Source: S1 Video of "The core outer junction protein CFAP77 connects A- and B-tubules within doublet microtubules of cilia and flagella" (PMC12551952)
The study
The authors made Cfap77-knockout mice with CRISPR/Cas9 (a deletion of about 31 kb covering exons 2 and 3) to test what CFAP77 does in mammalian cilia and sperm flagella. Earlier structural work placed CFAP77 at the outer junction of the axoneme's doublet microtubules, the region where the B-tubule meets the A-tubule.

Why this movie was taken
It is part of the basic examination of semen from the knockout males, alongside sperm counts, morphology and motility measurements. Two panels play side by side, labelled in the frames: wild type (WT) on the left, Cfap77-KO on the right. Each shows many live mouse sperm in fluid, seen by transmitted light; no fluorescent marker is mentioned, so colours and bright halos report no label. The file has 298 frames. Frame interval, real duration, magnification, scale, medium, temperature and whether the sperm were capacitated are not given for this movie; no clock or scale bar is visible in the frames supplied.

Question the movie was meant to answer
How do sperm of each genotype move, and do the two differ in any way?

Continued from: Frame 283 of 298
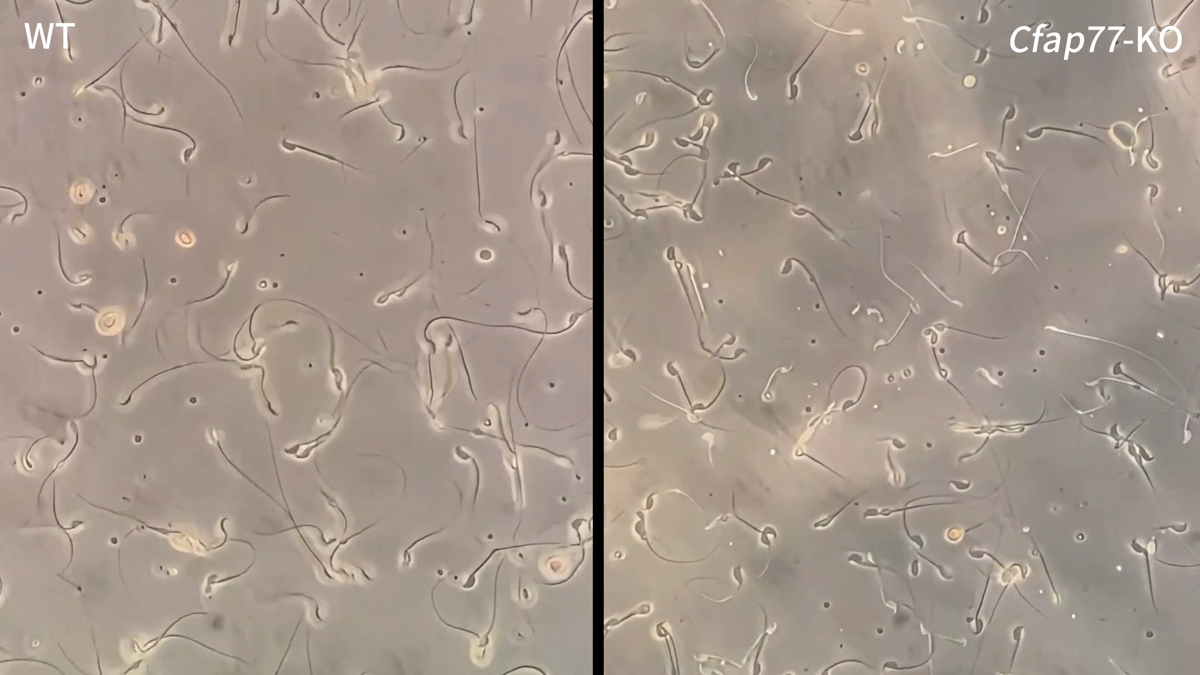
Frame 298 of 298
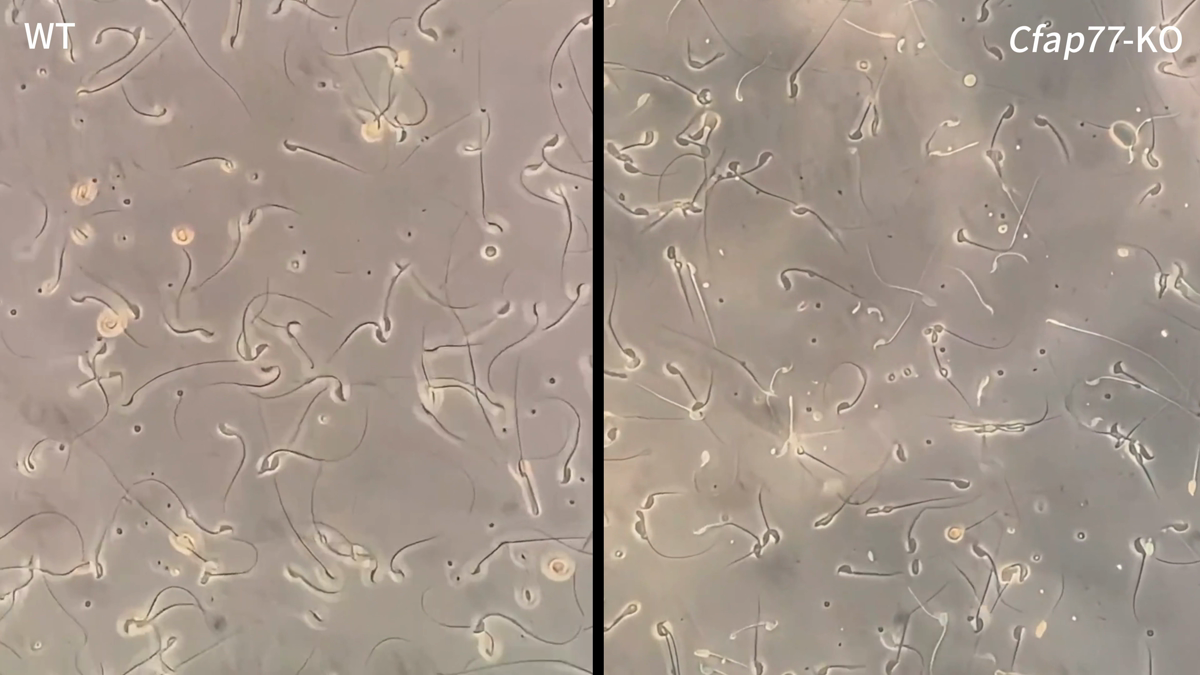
The wild-type flagella end the movie still swimming, and one held cell gives a clear view of repeated beating. In the lower middle, its head stays near one spot while its front part goes from almost straight to a hook, straightens, then hooks again to the same side. That recurrence fits dynein cycles working against an attachment. Free neighbours meanwhile replace one another, while the long-arched sperm and the round cells stay put, so no current carries the swimmers.

In the knockout, the central loop has opened to a shallow arch, and the hooked sperm's tail has swung from downward to sideways around a nearly fixed head. At upper right, another tail has swung from sideways to downward in the same way, though such swings could be passive. The straight pair and lower-right tangle remain inert.

CFAP77 is thus not essential for building or bending a flagellum, but far fewer cells without it travel. Weakened doublet seams probably make beating less effective, although these frames cannot exclude poor viability or adhesion.

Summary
Each sperm is driven by dyneins that slide its axoneme's doublets; sliding is converted into bends, and bends passing toward the tip push the cell forward. At frame 1 both genotypes showed heads with long tails. By frame 23 most wild-type sperm had changed place and curvature, and free cells kept replacing one another until frame 298. Some wild-type sperm were held yet bent repeatedly (frames 162–298), one held cell pivoted in place (192–237), and around frames 267–275 a swimmer probably pushed a round cell loose.

In the knockout, many straight sperm kept their places from frame 1 to 298, including the upper-left pair. A minority re-formed rings and arches around nearly fixed heads (frames 75, 162, 268–298), and a few travelled head-first, more slowly than one measured free wild-type sperm (50–76, 96–108). Over ten frames about 63% of the knockout's dark outlines stayed in place, against about 26% in wild type.

"Fixed" objects shifted slightly together in both panels: about two head lengths in wild type, mostly between frames 160 and 220, and half a head length in the knockout, mostly between frames 40 and 100. This is probably stage movement or slow drift, much slower than the swimmers.

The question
The movie answers partly. The genotypes differ: wild-type sperm mostly swim freely and turn over throughout (compare frames 1, 75, 162, 223 and 298), whereas most knockout sperm stay near one place. Knockout flagella are not uniformly paralysed, since some bend deeply and reversibly (frames 62–75 and 268–298). CFAP77 is thus not required to build a flagellum or for all bending, but its loss accompanies much scarcer travel. A separate study of Cfap77-knockout mice also found fewer motile sperm, lower speeds and normal morphology [PMC13002332].

The movie does not show why. Weakened doublet seams are a guess here, though losing CFAP77 damages the outer junction in Tetrahymena cilia [PMC10105768]; low viability, adhesion or handling could contribute. One field per genotype and no time scale preclude absolute speeds, beat frequencies or motile percentages.

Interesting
1. Knockout sperm share the deletion, yet some bend while many stay straight. Seam damage might accumulate until a flagellum fails, as others proposed when progressive motility fell during incubation [PMC13002332], or the straight cells may be dead. The mixture is clear; its cause is uncertain. Test: viability staining, ATP reactivation of demembranated sperm, and cryo-electron tomography of immotile and motile cells.

2. Active knockout tails often bend without carrying their heads far, and one slow swimmer swings its head widely (50–76). Bends may propagate poorly, or heads may be tethered, as in some wild-type cells. Confidence is moderate for the behaviour, low for the mechanism. Test: high-speed waveform tracing of free and deliberately head-tethered sperm of both genotypes, on non-adhesive glass.

3. A bent tail need not beat. A knockout tail at lower left holds one arc from about frame 74 to 298, and a wild-type sperm keeps its long arch throughout, whereas a held wild-type sperm hooks to the same side about every eleven frames (268–298). Locked dyneins, a stiff midpiece or adhesion along the tail could hold a curve. Confidence is high for the held shapes, low for the cause. Test: perfuse ATP over demembranated cells, or lift the tail with flow, and see whether the curve relaxes.

